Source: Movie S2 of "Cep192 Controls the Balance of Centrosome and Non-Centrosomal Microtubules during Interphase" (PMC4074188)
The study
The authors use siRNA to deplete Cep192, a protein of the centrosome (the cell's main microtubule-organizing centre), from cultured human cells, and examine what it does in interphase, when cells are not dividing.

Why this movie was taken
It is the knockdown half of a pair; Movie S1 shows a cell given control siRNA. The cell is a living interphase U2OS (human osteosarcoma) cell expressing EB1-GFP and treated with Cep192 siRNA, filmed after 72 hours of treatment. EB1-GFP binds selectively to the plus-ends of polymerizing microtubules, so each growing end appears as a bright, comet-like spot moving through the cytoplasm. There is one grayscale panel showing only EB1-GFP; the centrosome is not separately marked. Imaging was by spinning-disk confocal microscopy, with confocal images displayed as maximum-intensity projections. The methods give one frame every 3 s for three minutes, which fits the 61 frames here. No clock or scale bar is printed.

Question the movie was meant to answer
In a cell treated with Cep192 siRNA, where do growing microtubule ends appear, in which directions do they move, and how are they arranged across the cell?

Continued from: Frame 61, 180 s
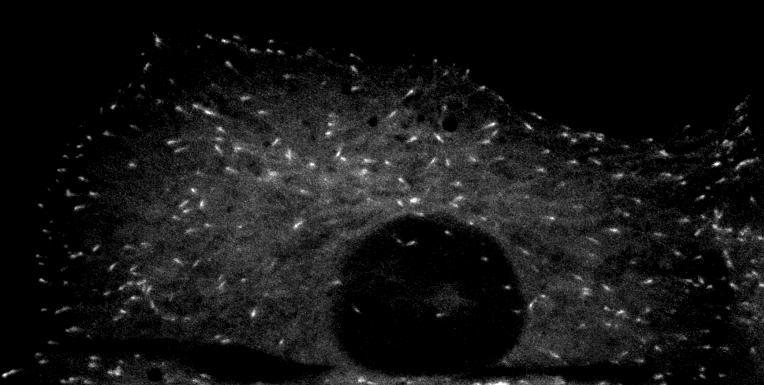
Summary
In this interphase cell, EB1-GFP marks microtubule ends adding tubulin, so the comets show where and in which direction the array grows. Growth stayed abundant from 0 to 180 s: detectable ends fell by only about a tenth while total fluorescence faded by nearly a third, as bleaching would cause. In the outer lamella about nine in ten followed ends grew outward, and several used neighbouring tracks that later separated (54–69 s). About nine in ten ends in the narrow arm also grew away from the nucleus; some were followed throughout 90–105 s without visible pause or catastrophe. Others followed the concave margin, probably guided by cortex or bundles.

The central cytoplasm was more mixed. Beside the nucleus on its free-margin side, and over the nucleus, roughly 60% of ends grew armward and 35% lamellaward. In the lamella one end crossed the outward traffic from 135 to 150 s. Starlike groups at 39–48 s and 57 s dispersed or changed place within a few frames, as crossing ends would. Ends passed the stationary haze over the nucleus without streaming from it; the control nucleus holds a similar faint patch away from its centrosome, so the haze is probably a nuclear body such as a nucleolus.

The paired control cell shows what a dominant centrosome looks like: one bright focus at the nuclear edge stays put for three minutes and ends diverge from it in many directions. No site here emitted diverging ends above chance. Dispersed or Golgi-associated nucleation, with guided growth, is a plausible alternative; in other cells AKAP450 scaffolds nucleation at the Golgi [PMC4113106].

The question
The movie answers this largely. Growing ends occur throughout the cytoplasm, including the lamella, narrow arm, margins and comet-rich zone beside the nucleus, with a few above or below the nucleus. They move outward toward both ends of the cell near the periphery, but in mixed directions centrally (21 s, 48 s, 174–180 s), with crosswise growth at 135–150 s. They form a dispersed, locally aligned array without an identifiable persistent aster. Outward growth at the periphery alone does not separate this cell from the control, which shows it too; the missing focus does. Where ends are born is not answered: comets were too crowded, and projection merges depths. The difference fits Cep192's known importance for recruiting γ-tubulin complexes to interphase centrosomes [PMC9879976], but one cell per condition, without a centrosome marker or a measure of depletion, cannot establish the cause.

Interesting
1. Ends repeatedly follow the nuclear edge (3–15 s, 114–135 s, 171–180 s), and in both directions: one runs away from the arm at 117–123 s, against armward neighbours at other times. Nearby microtubules may form a mixed-polarity perinuclear bundle. I am confident of the alignment and mixed polarity, less so of bundling. Image tubulin with EB1 and a Golgi marker, and track comets before and after Golgi disruption or AKAP450 depletion.

2. Ends line the narrow arm's concave margin, clearly at 30, 54 and 105 s. Actin or adhesions may steer them, keeping the arm aligned without a nearby aster. The alignment is clear; the cause is a guess. Co-image actin and adhesions, then perturb actin or the spectraplakin ACF7, which links microtubules to it.

3. The larger vacuole-like bodies near the free margin persist throughout, and the largest drifts toward the nucleus by about its own diameter over 180 s. They could be macropinosomes or swollen endosomes being carried inward, perhaps on microtubules, or pulled by margin retraction. The drift is clear; the identity is a guess. Use fluorescent dextran uptake and track the bodies with labelled microtubules in control and depleted cells.

